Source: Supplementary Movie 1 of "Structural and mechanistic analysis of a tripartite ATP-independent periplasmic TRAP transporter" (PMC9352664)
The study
The authors examine the structure and working of HiSiaPQM, a sialic acid transporter of the bacterium Haemophilus influenzae. It has a soluble substrate-binding protein (P) and membrane domains (QM). They also raised alpaca single-domain antibodies (VHHs, or nanobodies) against HiSiaQM.

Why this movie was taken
It belongs to the set-up and controls of a cell-free single-molecule assay. Purified proteins are used, with no cells. Artificial DOPC lipid bilayers on glass are imaged by TIRF microscopy, which excites only a thin layer at the coverslip. The grey signal is nanobody VHH QM 3 carrying the dye AF-555 ("Nb3-AF555"). Left panel: bilayer containing HiSiaQM, plus nanobody. Right panel: nanobody added to a bilayer without HiSiaQM. The bilayer itself is not shown in a separate channel. Camera exposure was 10 ms; no clock is printed and playback speed is not stated. Scale bar 3 µm. The labels and bar seen in the first frame are missing from the last, so the end may include a video fade.

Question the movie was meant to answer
Where does the labelled nanobody signal appear on bilayers with and without HiSiaQM, and how does it behave over time?

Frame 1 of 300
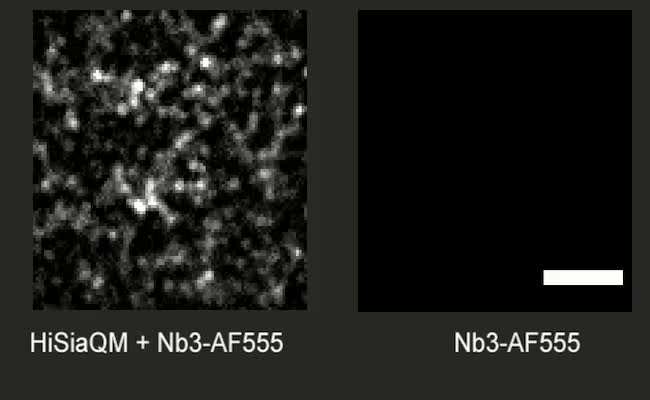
HiSiaQM is the membrane part of a TRAP transporter. In *H. influenzae*, the soluble protein HiSiaP captures sialic acid in the periplasm and delivers it to QM, which carries it across the inner membrane using the sodium gradient rather than ATP. Here the purified QM sits in an artificial DOPC bilayer without cells, and HiSiaP is not shown, so the movie tests nanobody binding and mobility, not transport. Nb3 binds the periplasmic side of inward-facing QM with a dissociation constant of 0.64 nM [PMC10774421], so Nb3-AF555 marks transporters whose periplasmic side it can reach. A nanobody held at the membrane stays within the thin TIRF layer, whereas a free one should diffuse through it too quickly to form a sharp spot in 10 ms.

At the start, the bilayer with QM already carries many bound nanobodies, seen as crowded spots that merge in places into brighter patches. Those patches could be neighbouring complexes blurred together, or clustered QM; one frame cannot separate these, and spots cannot be counted as single transporters. The bilayer without QM shows no detectable Nb3, which fits retention that depends on QM. However, that panel is completely black, without even the camera noise any exposure should carry, so its display cut-off could also hide weak sticking to lipid or glass. Whether the complexes diffuse laterally, as expected in a fluid bilayer, or stay fixed needs later frames.

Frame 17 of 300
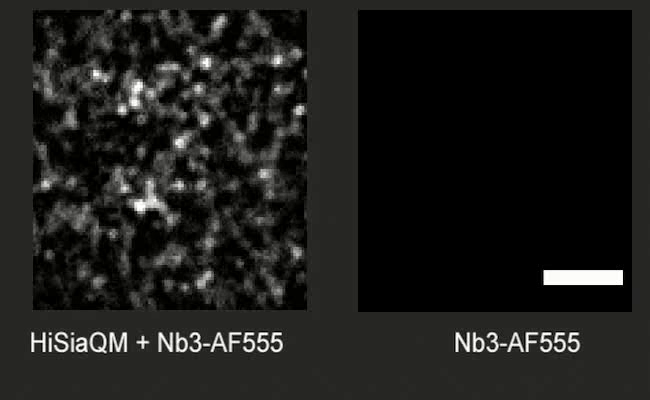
Much of the nanobody-labelled QM stays in place over this interval. The branched bright patch near the middle of the bilayer and the bright pair above it keep their positions and shapes, so these complexes look confined or immobile rather than freely diffusing. Each camera image is held for two movie frames, so if the images are consecutive 10 ms exposures, about 0.08 s has passed. A membrane protein diffusing at about 1 µm²/s, typical of a fluid bilayer, would then move about 0.6 µm, which would be visible here. QM may be dragging on the glass beneath the bilayer or sitting in clusters, but without a clock the true interval is uncertain.

Some signal does change locally. Between the two bright groups, an elongated spot becomes compact and brighter late in the interval, and two spots beside the branched patch dim. Short movements, dye blinking or nanobody exchange could each explain this. The bilayer without QM stays black, so no Nb3 retention is detectable on lipid alone at this display setting.

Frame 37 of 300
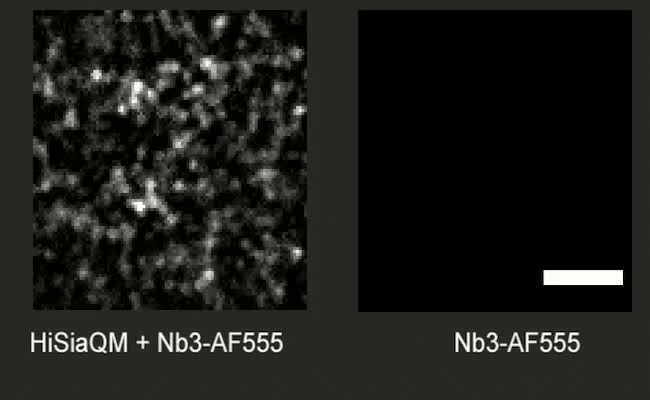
The brightest nanobody-labelled QM complexes remain in place while their signal fluctuates, which strengthens the case for confined or immobile transporter. The branched patch and the bright pair above it keep their outlines, although free diffusion at about 1 µm²/s would carry a complex roughly 0.6 µm in these ten camera images, if each is one 10 ms exposure. Probably some QM is pinned to the glass or clustered. Much of the dim texture between the bright sites also repeats from image to image, so most of the visible dim signal is held too. A mobile fraction could still be missed if its molecules move fast enough to blur into an even haze.

The local changes I noted earlier now look like reversible flicker: the two spots beside the branched patch brighten again where they were, then fade, and the spot between the groups alternates between compact and elongated. Recovery at the same site argues against permanent bleaching there. Photon noise or dye blinking is the simplest explanation; rebinding of nanobody to the same QM is possible but not shown. Without QM, the control bilayer still shows no detectable Nb3.

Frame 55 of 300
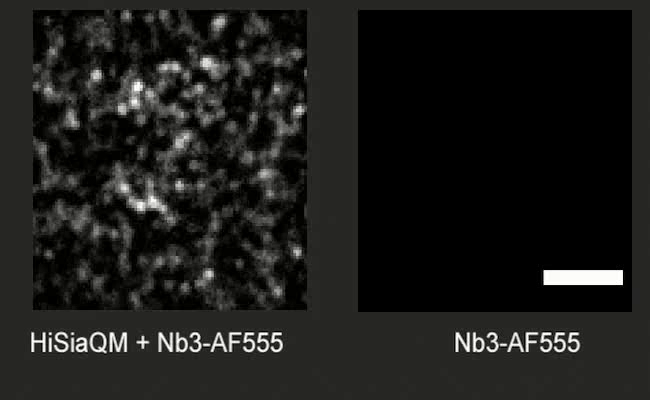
Most of the labelled QM is still held in place, but the branched patch has now rearranged over less than a micrometre. Its upper arm fades stepwise, while the gap to the neighbouring spot on its other side fills in and stays filled, turning the patch into a bent chain. This revises my earlier view that its outline was fixed. A few complexes may be moving slowly within a crowded or clustered region, but unequal blinking, nanobody exchange or bleaching at fixed, unresolved sites could produce the same change.

The bright group above keeps its position, and the spot between the groups lengthens and then shortens again, so its change remains reversible. The farther of the two spots beside the patch has lost much of its signal. Because several of these changes last for many successive camera images, independent photon noise explains them less well. Successive images in this movie do carry over slightly into one another, however, so very brief steps are softened. The control bilayer without QM still shows no detectable Nb3.

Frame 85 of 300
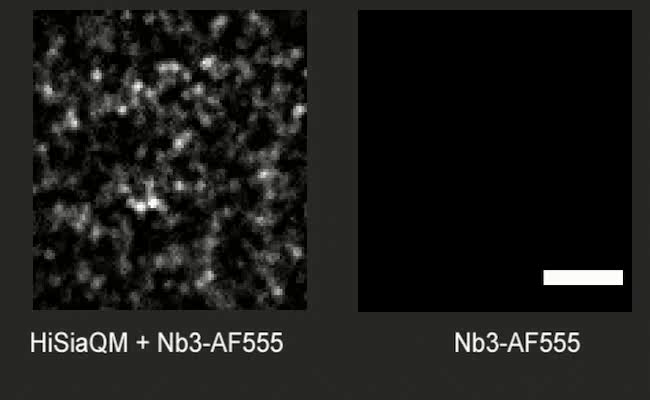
The labelled QM is still mostly held in place, and the main change is loss of nanobody signal at fixed sites. In the bright pair, the lower member fades between about frames 70 and 75 and stays mostly dim, while its partner and the spot beside it keep their positions. No comparable spot appears nearby, so AF555 bleaching, a long dark state or nanobody release fits better than QM moving away. Release is probably the least likely: Nb3 binds QM with sub-nanomolar affinity [PMC10774421], which usually means slow release, and this interval is only about 0.15 s if each camera image is one 10 ms exposure.

The branched patch shrinks back toward its two brightest spots as its outer ends dim, and its upper arm is faintly visible again. The filled gap I described as lasting has dimmed, briefly refilled and dimmed again, which favours fluctuating dyes at fixed, unresolved sites over slow rearrangement of QM. Across the whole bilayer the Nb3 signal has fallen by about 14% since the start, so some bleaching or net unbinding is under way. Without QM, the control bilayer still shows no detectable Nb3.

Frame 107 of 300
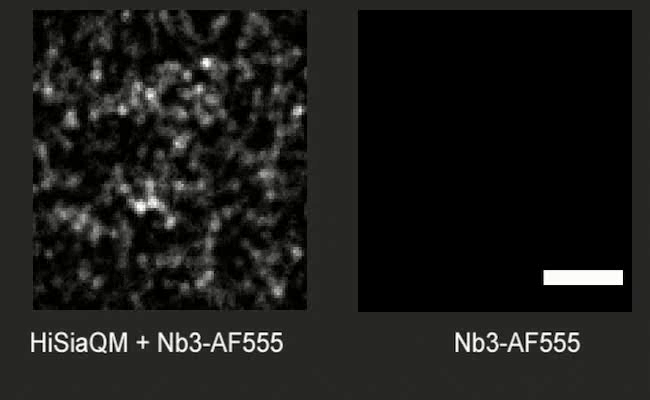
The labelled QM remains held in place while Nb3 signal redistributes among fixed sites. In the bright group above, the upper-left spot dims as its neighbour about half a micrometre away brightens. Both are visible together partway through, so this is better read as two separate labelled sites changing independently than as one complex hopping.

The branched patch keeps its two brightest spots and regains its upper arm. On its other side, a faint tail lengthens and, from about frame 103, ends in a distinct spot roughly 1 µm from the patch. This probably relights a site that had dimmed earlier, which would mean that loss was a reversible dark state rather than bleaching. A newly bound nanobody, or a complex creeping outward along the tail, could look similar.

The total signal changes little within this interval but is now about 16% below the start, so slow bleaching or net unbinding continues beneath the local flicker. Without QM, the control bilayer still shows no detectable Nb3.

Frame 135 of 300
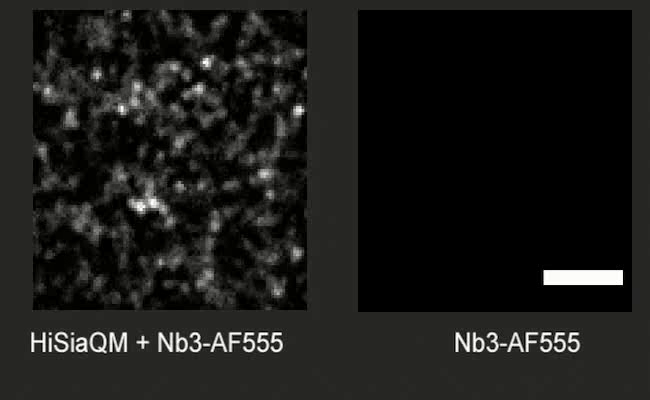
The labelled QM stays anchored, and this is no longer seen only in the crowded patches: several isolated Nb3 spots near the edges of the field also hold position. Over these 14 camera images their centres shift by less than about 0.05 µm, and positions followed so far do not spread with time, so if each image is a 10 ms exposure these complexes move well over a hundred times more slowly than the 1 µm²/s I used for comparison. Contact between QM and the glass is a likely cause, though the movie does not show it.

The clearest local change is at the spot beside the patch on the side away from its tail. It loses about two thirds of its signal between about frames 115 and 123, while a site roughly 0.4 µm away brightens by 129. Both sites were lit together earlier, so two fixed sites changing separately is the simpler reading, but the matching timing leaves a short hop possible. In the bright group above, the neighbour that had brightened fades while the upper-left spot remains. The spot at the end of the patch's tail dims without moving outward, which weakens the creeping-complex idea, and the upper arm fades, returns, then weakens again.

Total signal is now about a fifth below the start, which fits bleaching better than flicker alone. Without QM, the control bilayer still shows no detectable Nb3.

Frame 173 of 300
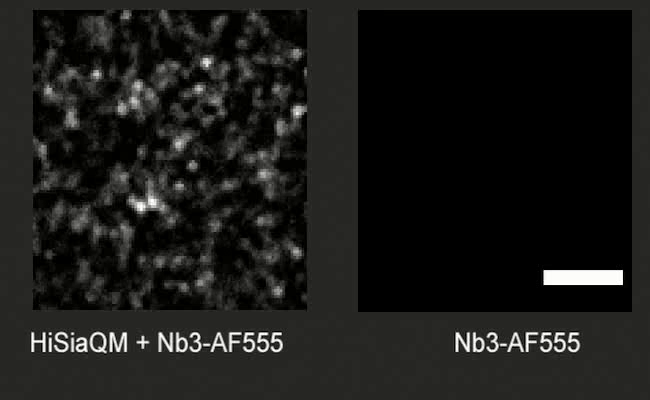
The labelled QM is still held in place, and its Nb3 signal shows gains as well as losses. A compact spot appears between frames 154 and 160 in a gap about 2 µm from the branched patch and then stays put through frame 173. This place was already lit during roughly the first 50 frames before fading, and no neighbouring spot travels into the gap, so a dye leaving a long dark state on fixed QM fits best. A nanobody binding there anew would look the same. A second spot, near a corner of the field, lights up abruptly at about frame 149; it too had been lit around frame 110, so both gains return to known sites.

Signal is lost along a chain of sites on the far side of the patch, which is bright at frame 141, weakens by 148 and is mostly dim by the end, with no sign that it moves away as a unit. This could be bleaching or a long dark state.

The patch keeps its two brightest spots while its upper arm and tail weaken. Losses outweigh gains overall: about a quarter of the starting Nb3 signal is gone, probably mainly through bleaching. Without QM, Nb3 remains undetectable in the control.

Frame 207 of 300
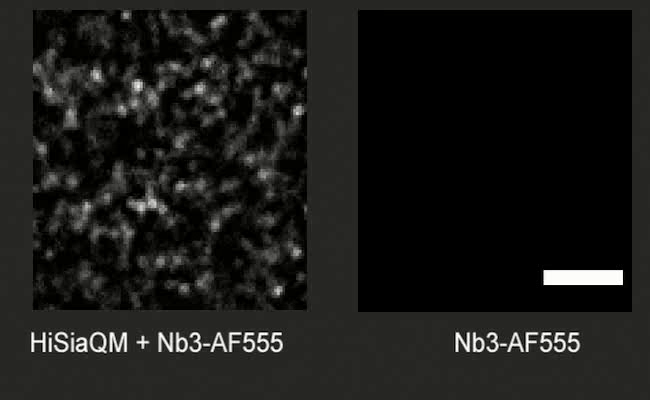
The labelled QM stays anchored, while Nb3 signal turns on and off at individual sites. The compact spot that appeared in the gap between frames 154 and 160 dims somewhat, holds its position through frame 201 and is gone by 207 to 209. Its visible episode lasted roughly 20 to 25 camera images, or about 0.2 to 0.25 s if each is a 10 ms exposure. No comparably compact spot appears beside it, though a short move into the faint signal nearby cannot be excluded. A single dye switching on and then going dark or bleaching is the simplest reading; brief nanobody binding and release would look the same.

The branched patch keeps its shape, but its two brightest spots weaken, one from about 193 and the other most clearly near 207, and the spot between the groups also fades. Conversely, one site in the group above becomes brighter at 207. These opposite changes argue against a sudden uniform loss of illumination or focus, although total Nb3 signal has drifted down by almost 30% since the start. Whether the patch itself is bleaching needs later frames. Without QM, Nb3 remains undetectable in the control.

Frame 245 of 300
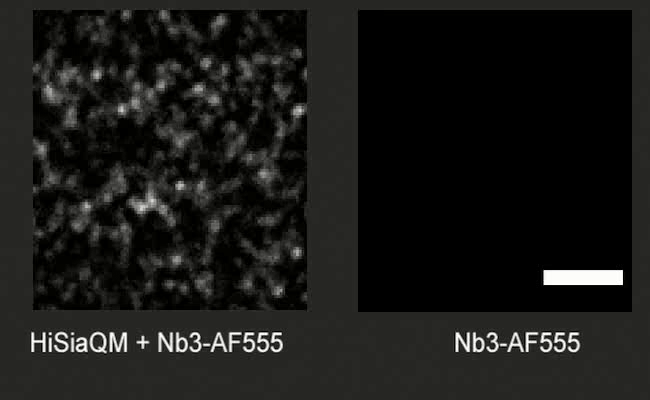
The labelled QM is still anchored, and the branched patch shows that its weakening at frame 207 was not simply bleaching. Its main junction is brighter again by 213 and stays bright through 232, the neighbouring spot takes over as brightest at about 237 to 239, and both are weaker at 245. The upper arm and tail stay on the same sites throughout. Several dyes fluctuating on fixed, closely packed QM explain this more simply than transporter moving within the patch.

In the group above, the site that flared at 207 falls back by about 215 to slightly below its level before the flare, while its two neighbours remain. A rise and fall lasting only a few camera images at one position fits one dye switching on and off within a shared spot, though brief nanobody binding would look similar. An isolated spot beside the patch stays visible and in place throughout, so binding there outlasts the interval.

Many other sites are dimmer, and about a third of the starting Nb3 signal has now gone. That loss has been gradual since the first frames, as expected for dyes bleaching one by one. Without QM, Nb3 remains undetectable in the control.

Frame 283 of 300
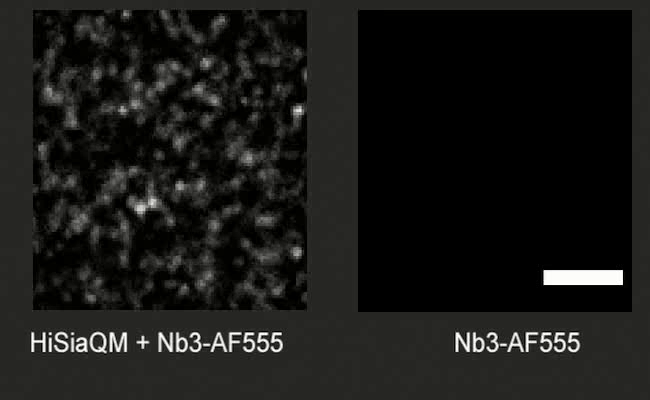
The labelled QM is still anchored, and bound nanobody keeps lighting the same sites while individual signals rise and fall. Toward the far side of the field from the branched patch, one spot fades after frame 245 as another about 0.8 µm away brightens modestly and stays bright from 270 to 283. Both were already visible together before the change, so two fixed sites changing independently fit better than one QM hopping.

The isolated spot beside the patch dims from about 256, is faint by 277 and partly recovers in place at 283. It had made a similar dip between about frames 135 and 180 and recovered then too, so repeated dye dark states explain it most simply; nanobody release and rebinding is possible. The patch keeps its two brightest spots, but its tail drops to less than half its signal by about 268 and stays dim.

Several formerly bright isolated spots are dim by 283, while two near the field edge persist. Total Nb3 signal is now nearly 40% below the start, so bleaching is substantial, although net unbinding could look the same. Without QM, Nb3 remains undetectable in the control.

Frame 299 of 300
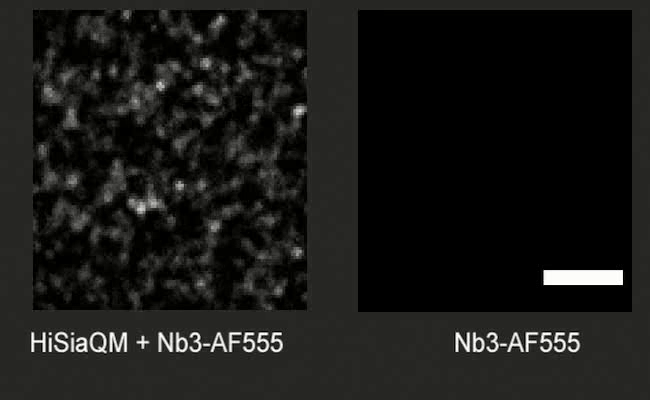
The labelled QM stays anchored to the end, while Nb3 signal still switches at individual sites. A spot about 4 µm from the branched patch, bright at 283, weakens by 286 and does not recover. Conversely, a compact spot brightens abruptly between about 295 and 299 in the group above the patch. The same place flared briefly near frames 65 and 265, so a dye returning from its dark state fits better than QM arriving, with nanobody rebinding still possible. The patch dims at both main spots by 288, then flares at about 295 at the spot beside the junction rather than at the junction itself. The isolated spot beside it regains its former level at about 289 to 292, supporting a reversible dark state.

Two spots near the field edge persist although about 40% of the starting Nb3 signal has gone, so many sites outlast the bleaching or unbinding. Without QM, Nb3 remains undetectable throughout, which fits QM-dependent retention. However, that panel lacks even background noise, so the display cut-off could hide weak binding. The movie shows binding and little lateral mobility, but not transport.

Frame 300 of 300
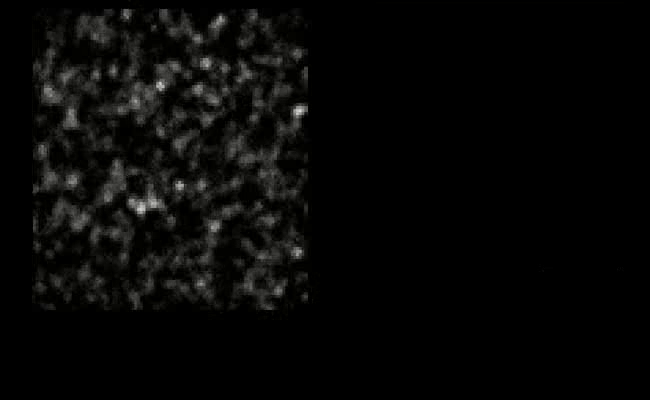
The nanobody-labelled QM shows no change in this last step, because this is the same camera image held while the labels and scale bar are removed. The branched patch, the isolated spot beside it, the newly brightened spot in the group above and the two persistent spots near the field edge are all identical, down to the dim background between them. It therefore adds no independent evidence that QM is immobile or that Nb3 stays bound.

Every camera image in the movie is held for two frames, so the whole record is about 150 images, or roughly 1.5 s if they are consecutive 10 ms exposures. That spacing is not printed, so times and diffusion limits stay conditional on it. The darkness of the QM-free bilayer also carries no weight here, because that panel's scale bar has vanished as well; the case for QM-dependent retention rests on the earlier frames, where the control panel is blank rather than merely dim.

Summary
HiSiaQM is the membrane part of a sialic acid transporter that accepts substrate from HiSiaP and uses the sodium gradient. Here, purified QM sits in a DOPC bilayer and Nb3-AF555 reports where nanobody is held near the glass. At frame 1, Nb3 already marks many crowded sites on the QM bilayer, so binding began before the movie.

Most sites then stay in place, including a branched patch and two isolated spots near the field edge that last to the end. Their signals change separately: one member of a bright pair fades around frames 70–75, a spot appears by 160 and is gone by about 208, and the patch junction dims at 207 and recovers by 213. Beneath this flicker, total signal falls steadily by about 40%. Dye blinking and bleaching on fixed complexes explain this most simply, with nanobody exchange possible. Each camera image is held for two frames, so the movie spans about 1.5 s if exposures are consecutive. No transport is shown.

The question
The movie answers partly. Nb3 signal appears on the QM bilayer and is undetectable without QM from frame 1 through 299, which fits QM-dependent retention. The control panel is uniformly black, however, without even background noise, so its display range could hide weak or brief binding, and nothing in it confirms an intact bilayer.

Over time, sites hold position (compare frames 1, 55, 135 and 245) while their brightness fluctuates and most weaken. Isolated spots stay within a few hundredths of a micrometre, and much of the dim texture repeats too, so the visible labelled population is largely immobile. The nearest thing to a hop is two sites 0.4 µm apart trading signal around frames 115–129, but both had been lit together before. Molecules moving too fast to form spots would be missed. Without a printed clock, diffusion and binding lifetimes remain conditional.

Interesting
1. Labelled QM shows very little lateral movement. Contact with the glass, aggregation or a non-fluid bilayer could hold it; later work with the same kind of assay also describes the QM as immobilized [PMC10774421]. I am confident for the resolved sites, less so for any fast, blurred fraction. Tracking sparse QM on a polymer cushion, with photobleaching recovery of a labelled lipid, would separate these causes.

2. Nb3 signal goes off and returns at the same sites, as at the isolated spot beside the patch (dim from about 256, recovered by about 290, after a similar earlier dip). Dye dark states are likely. Rebinding is less so, because Nb3 binds with 0.64 nM affinity and, in the later assay, free nanobody was washed away before imaging [PMC10774421]. Varying laser power would change blinking and bleaching, and dye fixed directly to QM would show blinking alone.

3. The branched patch contains several independently fluctuating sites, so QM may be unevenly distributed or clustered. Confidence is low, because chance crowding gives similar patches, and optical resolution cannot show whether QM forms oligomers. Diluting QM, counting bleaching steps and comparing spacing with simulated random sites would test this.

